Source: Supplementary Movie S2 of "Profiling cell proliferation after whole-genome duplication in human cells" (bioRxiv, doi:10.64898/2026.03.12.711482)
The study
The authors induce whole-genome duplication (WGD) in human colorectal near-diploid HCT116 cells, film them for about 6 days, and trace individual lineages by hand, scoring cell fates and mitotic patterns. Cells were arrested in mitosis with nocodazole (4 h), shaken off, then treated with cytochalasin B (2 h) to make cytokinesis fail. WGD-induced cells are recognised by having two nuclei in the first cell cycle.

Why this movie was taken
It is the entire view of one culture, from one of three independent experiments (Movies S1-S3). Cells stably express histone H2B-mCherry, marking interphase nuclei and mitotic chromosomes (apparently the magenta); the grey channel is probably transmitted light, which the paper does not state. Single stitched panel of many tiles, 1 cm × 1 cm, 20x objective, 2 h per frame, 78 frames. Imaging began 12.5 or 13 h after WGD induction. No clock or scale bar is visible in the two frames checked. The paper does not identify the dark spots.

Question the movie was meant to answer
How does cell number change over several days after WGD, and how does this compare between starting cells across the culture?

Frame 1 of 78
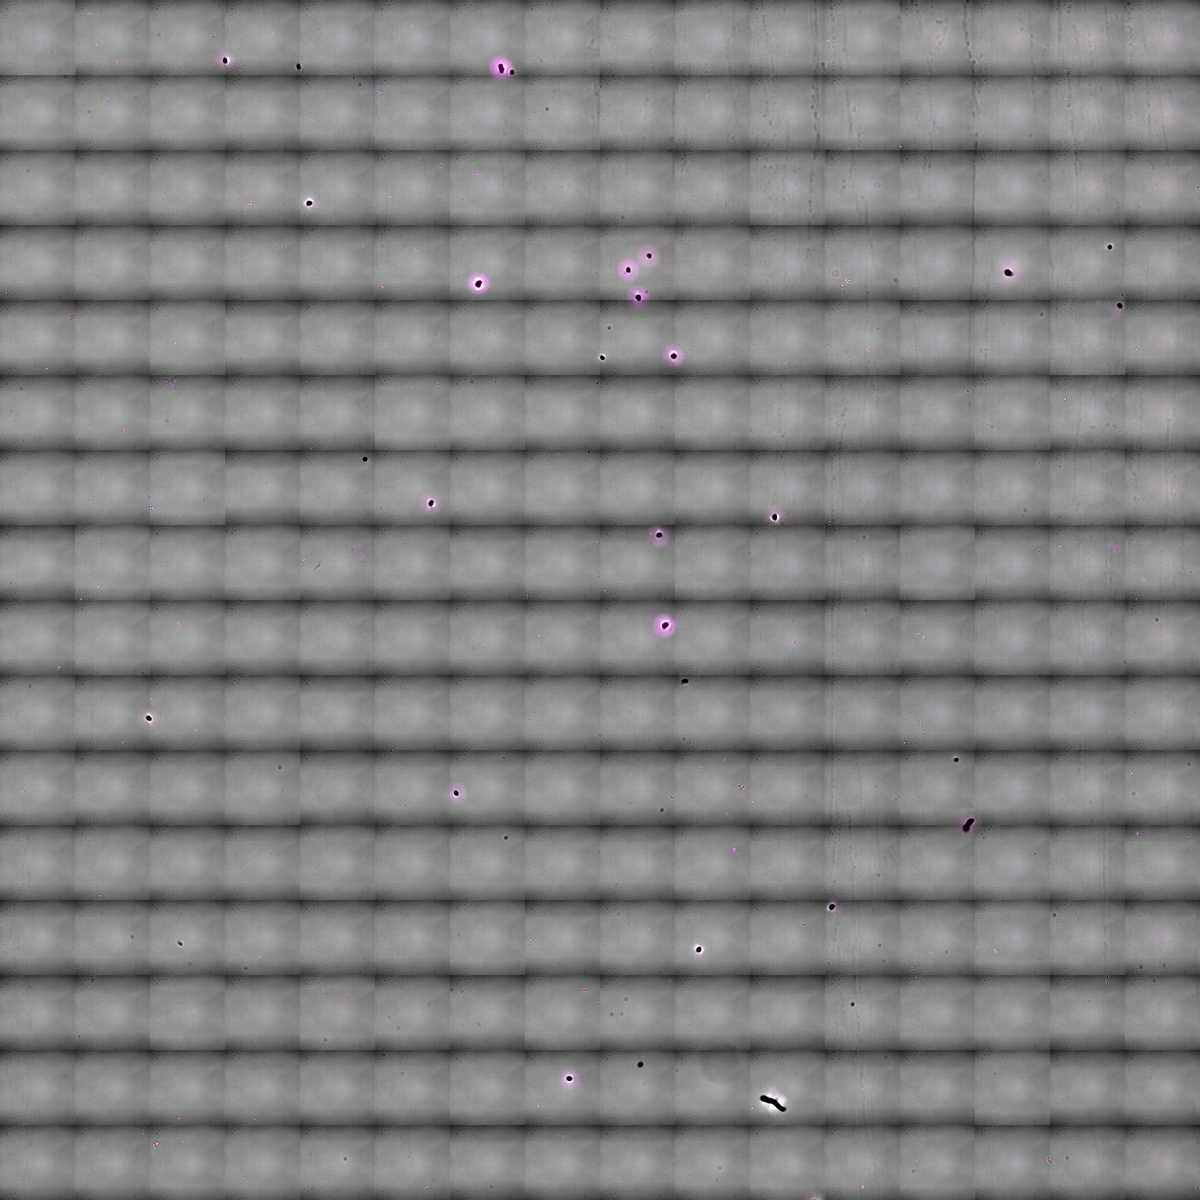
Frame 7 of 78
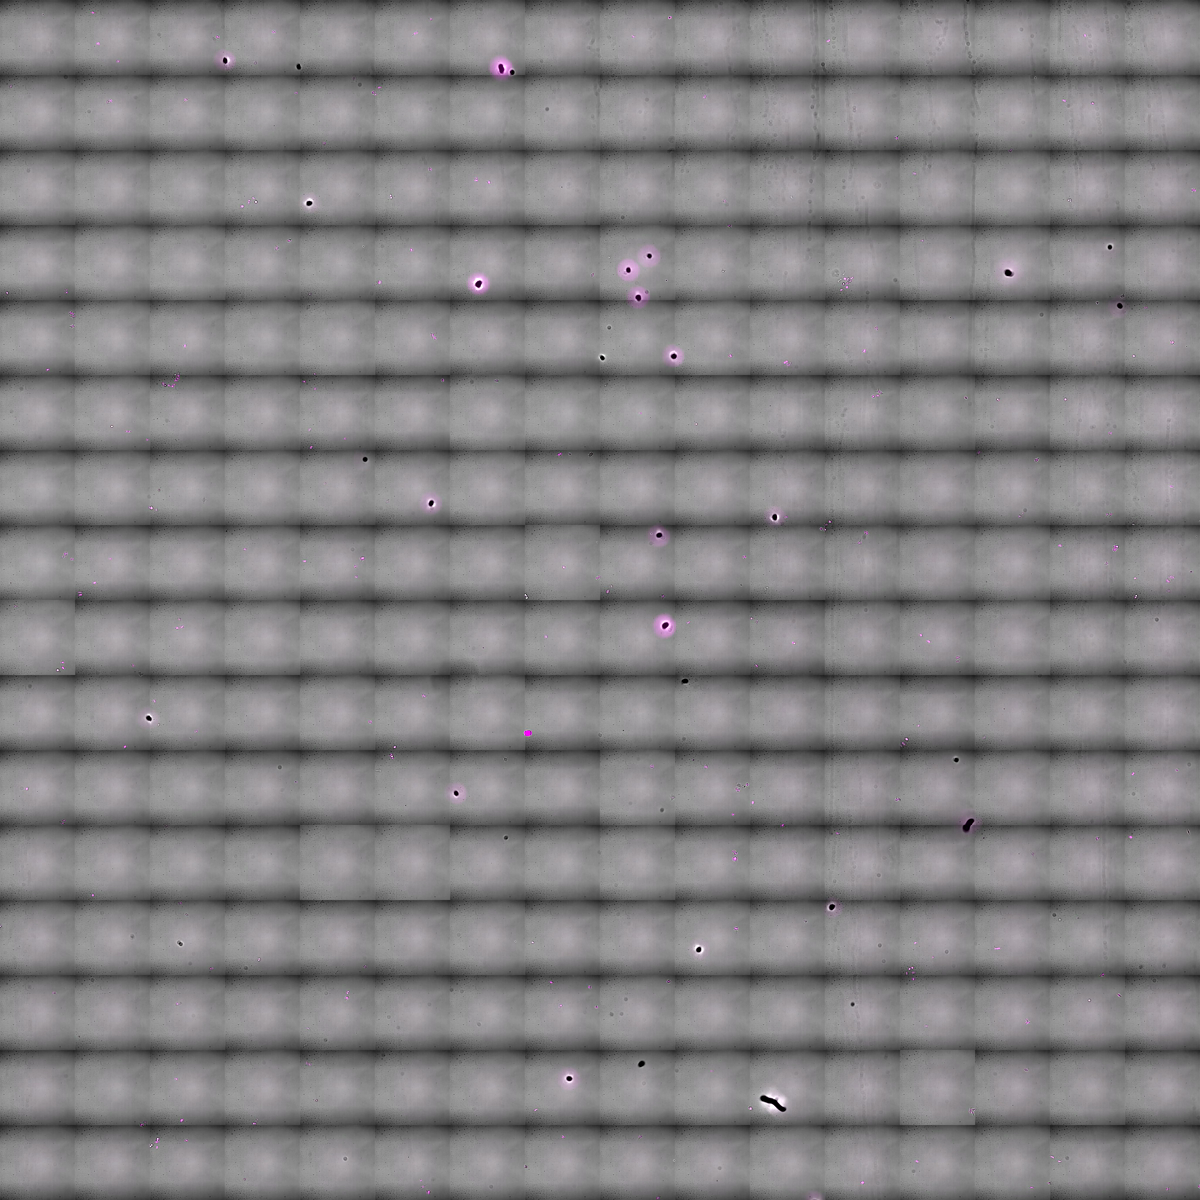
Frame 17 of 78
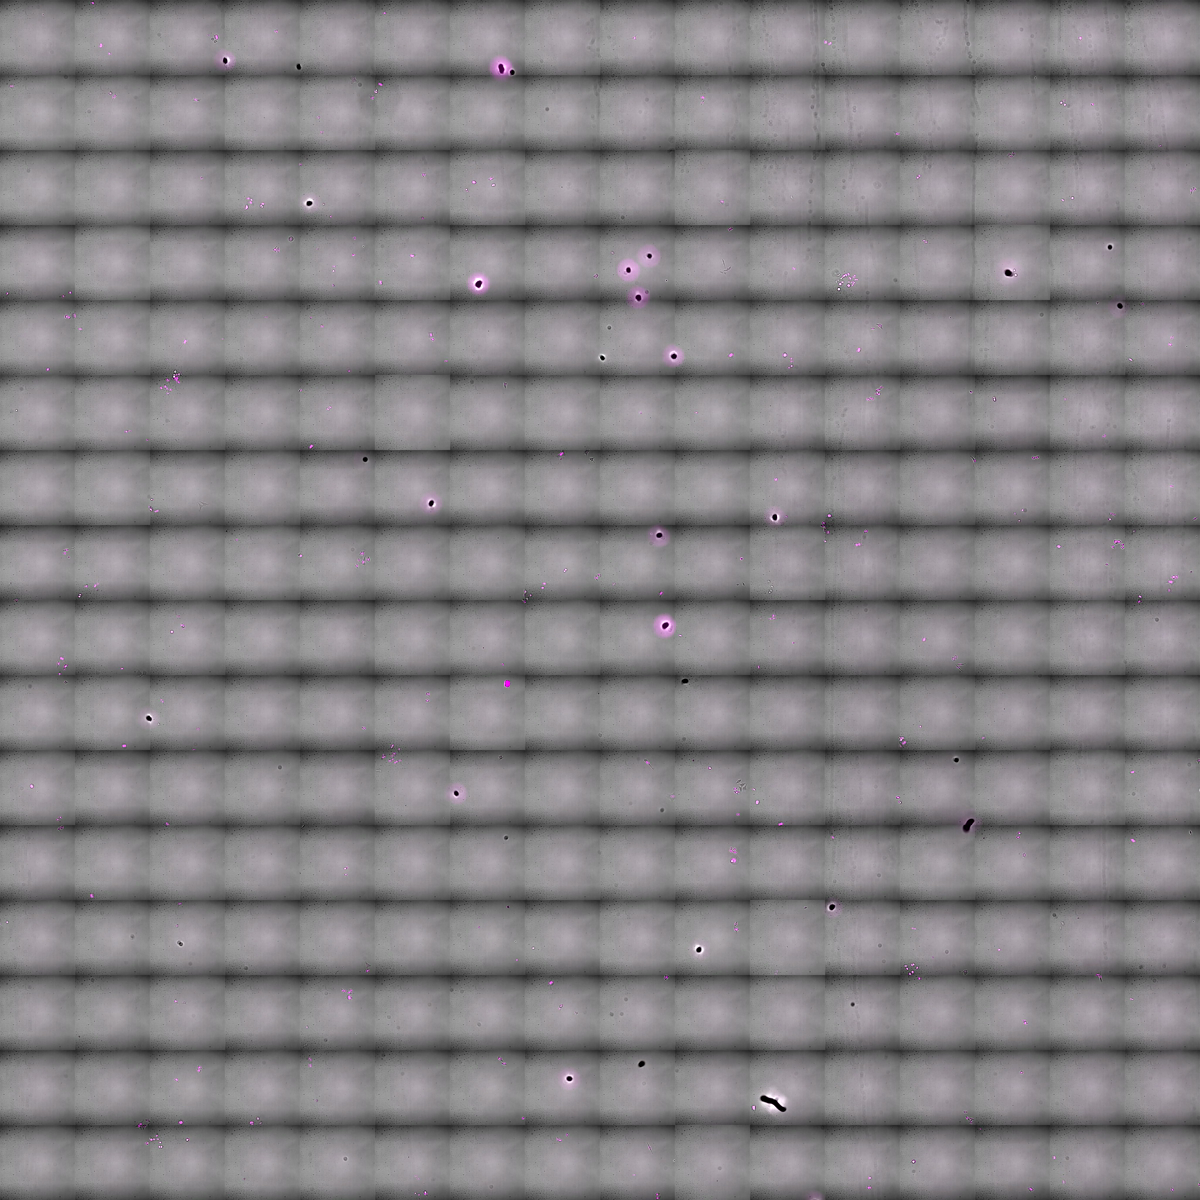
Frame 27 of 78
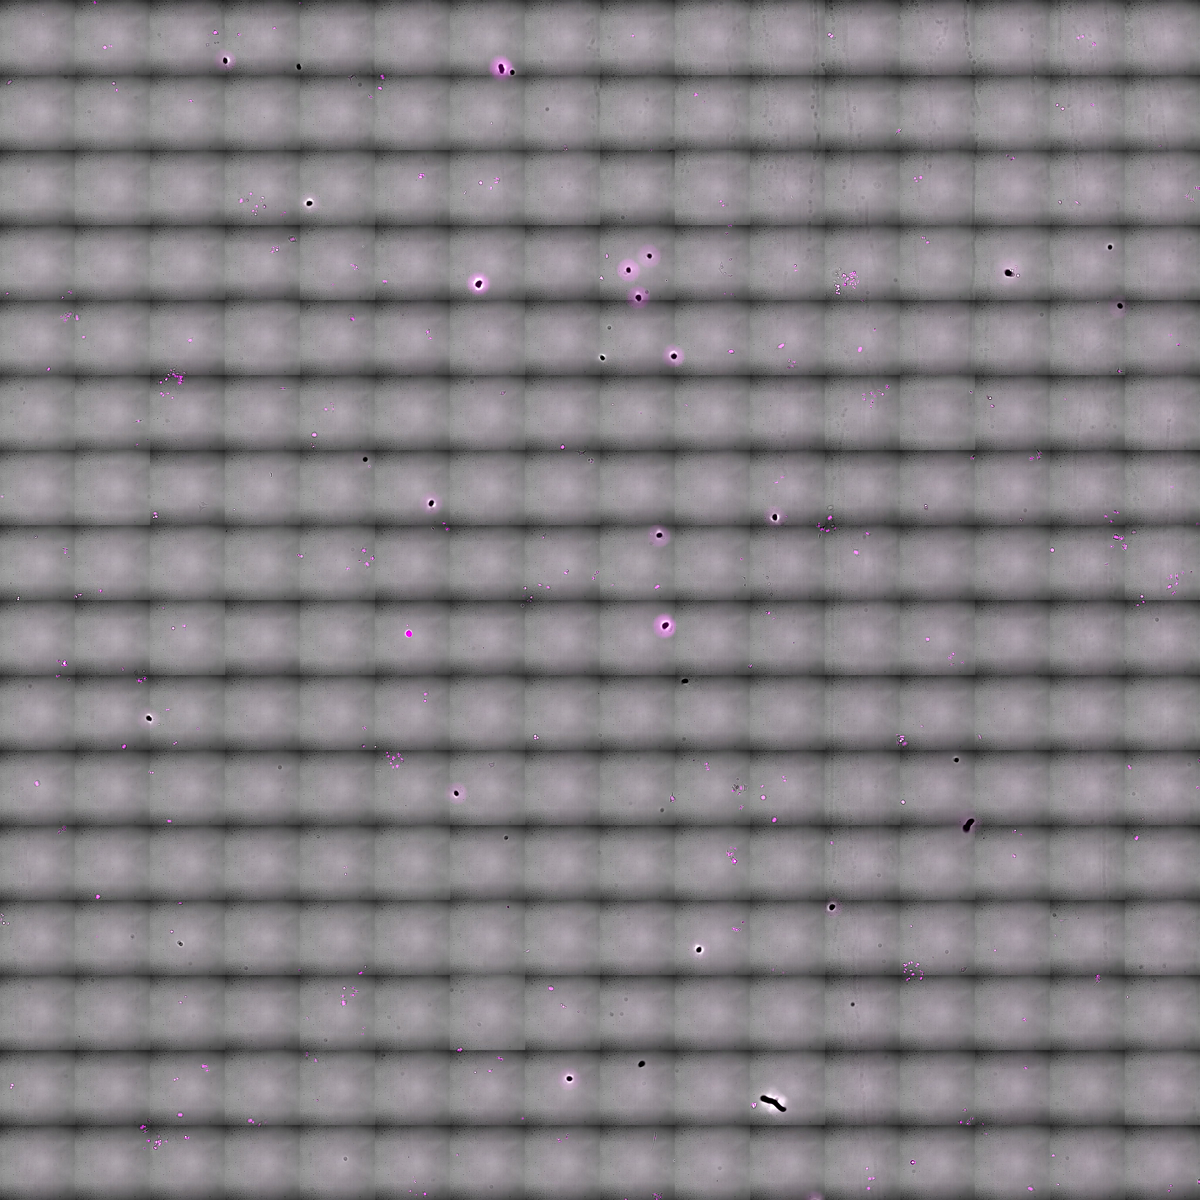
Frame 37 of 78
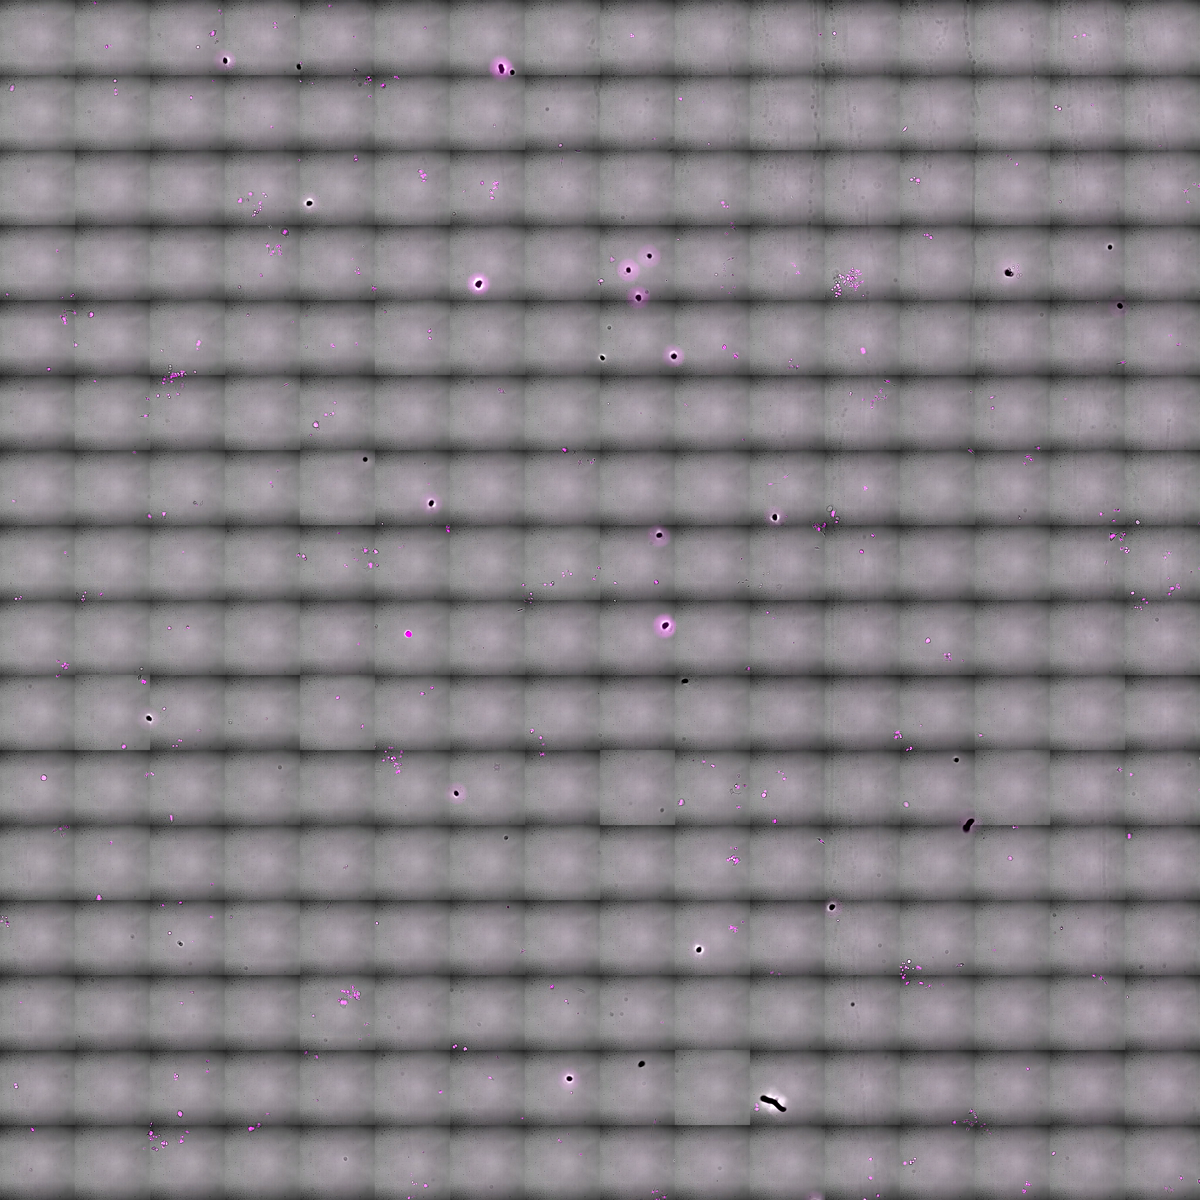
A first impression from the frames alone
Undivided cells enlarge their nuclei for six days without reaching an obvious size limit. Seen: many single cells stay single while their nuclei grow stepwise; one lone nucleus reaches about six times its first area, and at least one other becomes two-lobed. Established: p53-dependent arrest after tetraploidisation usually blocks cycling, while mitotic slippage and endoreplication raise DNA content. Inference: the long enlargement could be repeated replication without division, or an arrested cell whose nucleus flattens and swells without new DNA. Stepwise jumps separated by about a cell cycle would favour replication; smooth growth would favour arrest with hypertrophy. That distinction is testable in this movie and is not part of a simple divide, arrest or die scheme.

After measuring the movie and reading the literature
Some undivided cells keep enlarging their nuclei
After a treatment that doubles the genome, some colon cancer cells that never divide keep enlarging their nuclei for days, with some levelling off and others still growing at the end, and the film cannot tell whether they copy extra DNA or simply grow while arrested.

This film cannot say whether undivided cells copy extra DNA: DNA was not measured, bright nuclei clip in the overlay, and H2B-mCherry did not halve at division in my calibration.

What is seen is that some lone cells really do build large nuclei. The clearest stays single in all 78 frames while its half-maximum nuclear area rises 3.9-fold and its cell body spreads. A fixed threshold gives 5.3-fold, so the first reader's six-fold figure is partly brightening. Such gains are uncommon: area more than triples in 6% of 36 isolated tracks in this movie, 0 of 18 in S1 and 2% of 54 in S3. Gains above 1.5-fold occur in a third to two fifths of tracks in all three. Several large cells resolve into two touching nuclei, consistent with failed cytokinesis.

The absence of a size limit is only half right. Of 25 hand-picked nuclei, 8 gained under 10% in area after about three days, 7 gained 10-20% and 10 gained at least 20%; in 7 the second half brought more growth than the first.

Stepwise growth is mostly unsupported. Nuclei in groups also brighten two-fold early and then hold steady. A staircase test that ignores this shared rise misses half or more of true doublings in simulation. After correcting for it, 20 of 26 nuclei fit a smooth curve better, 4 a staircase of doublings and 2 neither; none of the 4 is in this movie. H2B ends at a median of about 1.8 times that of grouped nuclei, but above four-fold in 3 of 24.

The simplest reading, an inference, is that cells which stop or delay division keep growing, with nucleus, cell and reporter enlarging together and at most one replication in most cells. p21-arrested cells accumulate constitutive GFP up to 15-20-fold while dividing cells do not, and cells held in G1 for six days enlarge. Repeated endoreplication remains open for the few nuclei with the largest H2B excess. Flattening may add to late area gains, as three nuclei here widen while H2B slows.

The source paper draws many first-generation lineages as arrested to 108 h and shows first cycles up to about 90 h. I viewed all four figures and all five supplement pages and found no nuclear size or H2B time course for these cells. What remains new is a descriptive detail of a known phenomenon. Unclipped H2B images with EdU or DNA staining of the final giants would decide the cause.

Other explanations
1. Repeated endoreplication (two or more rounds). About 25% as main process in the largest nuclei. For: 148, 273 and S3 14 exceed grouped nuclei by 4-6x in H2B; staircase favoured in 4 of 26. Against: of those three, 148 and 273 fit smooth curves better and only 14 favours the staircase.
2. Nuclear flattening or spreading without more material. About 10% as main process, but may contribute late, since S2 50, 117, 206 gain area while H2B slows. Against: H2B also rises.
3. Mitotic slippage or failed cytokinesis in a later mitosis. About 5% as main process; an event shorter than 2 h could be missed; no clear rounding in 148, 126, 145, 273.
4. Display artefact. Inflates area (5.3x fixed threshold against 3.9x half-maximum in 148) but does not explain it; halos steady.
5. Overlapping cells. Rejected for 148, 126, 145, 273; some automatic tracks (4, 41, 92, 336, 251) include debris, division or groups.
6. Dying or swelling cells. Explains only late jumps such as 51 (3,000 -> 5,600 at f49-55, then loss).

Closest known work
Nearest: PMC2815749 (opened by search terms). p21-arrested HT-1080 cells grow almost exponentially for 3 days, CMV-driven GFP per cell up 15-20 fold, flat in dividing cells, and do not grow indefinitely. Same: reporter accumulates in non-dividing cells and holds in dividing ones. Differs: induced p21, bulk measurement, no WGD, no nuclear size. Left as new here: only single-cell nuclear area over six days in undivided HCT116 cells of a WGD-induced culture.
PMC10659931 (opened by search terms): RPE1 and MCF7 held in G1 for 6 days enlarge; nuclear area is a proxy for cell size; no WGD.
PMC6386581 (opened by search terms): growth during arrest makes DNA limiting; could explain plateaus, not tested here.
PMC8881269 (opened by search terms): tetraploid HCT116 limited by p53-dependent arrest; passages read do not follow nuclear growth.
PMC5177773, PMC9957731, PMC10338627 (openings only): endoreplication or endocycling in polyploid giant cancer cells, the rival's known form.
PMC4825921 (not available): its title, cited in PMC8881269, reports senescence of tetraploid cells after DNA replication.

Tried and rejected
Earlier staircase result (25 of 25 smooth, simulation 40/40): overstated. With the common H2B rise included, detection fell to 35-50%; repeated with correction, 20 smooth, 4 staircase, 2 ties. The correction uses group medians of mixed cells and clipping was not reached in the simulation.
Earlier claim that growth generally slows: withdrawn for area; 10 of 25 still gained >=20% late.
H2B halving at division as DNA calibration: failed. Summed daughters were about 1.4-1.5x the mother, daughters 0.85-1.02 and 0.51-0.54 of it, in 84, 116 and 118 division-like events.
Fixed-threshold area: rejected as brightness-inflated.
Gain or lamp drift: halos steady. Duplicated frames: none. Cell-free magenta background rose 0 to 7 and was subtracted locally.

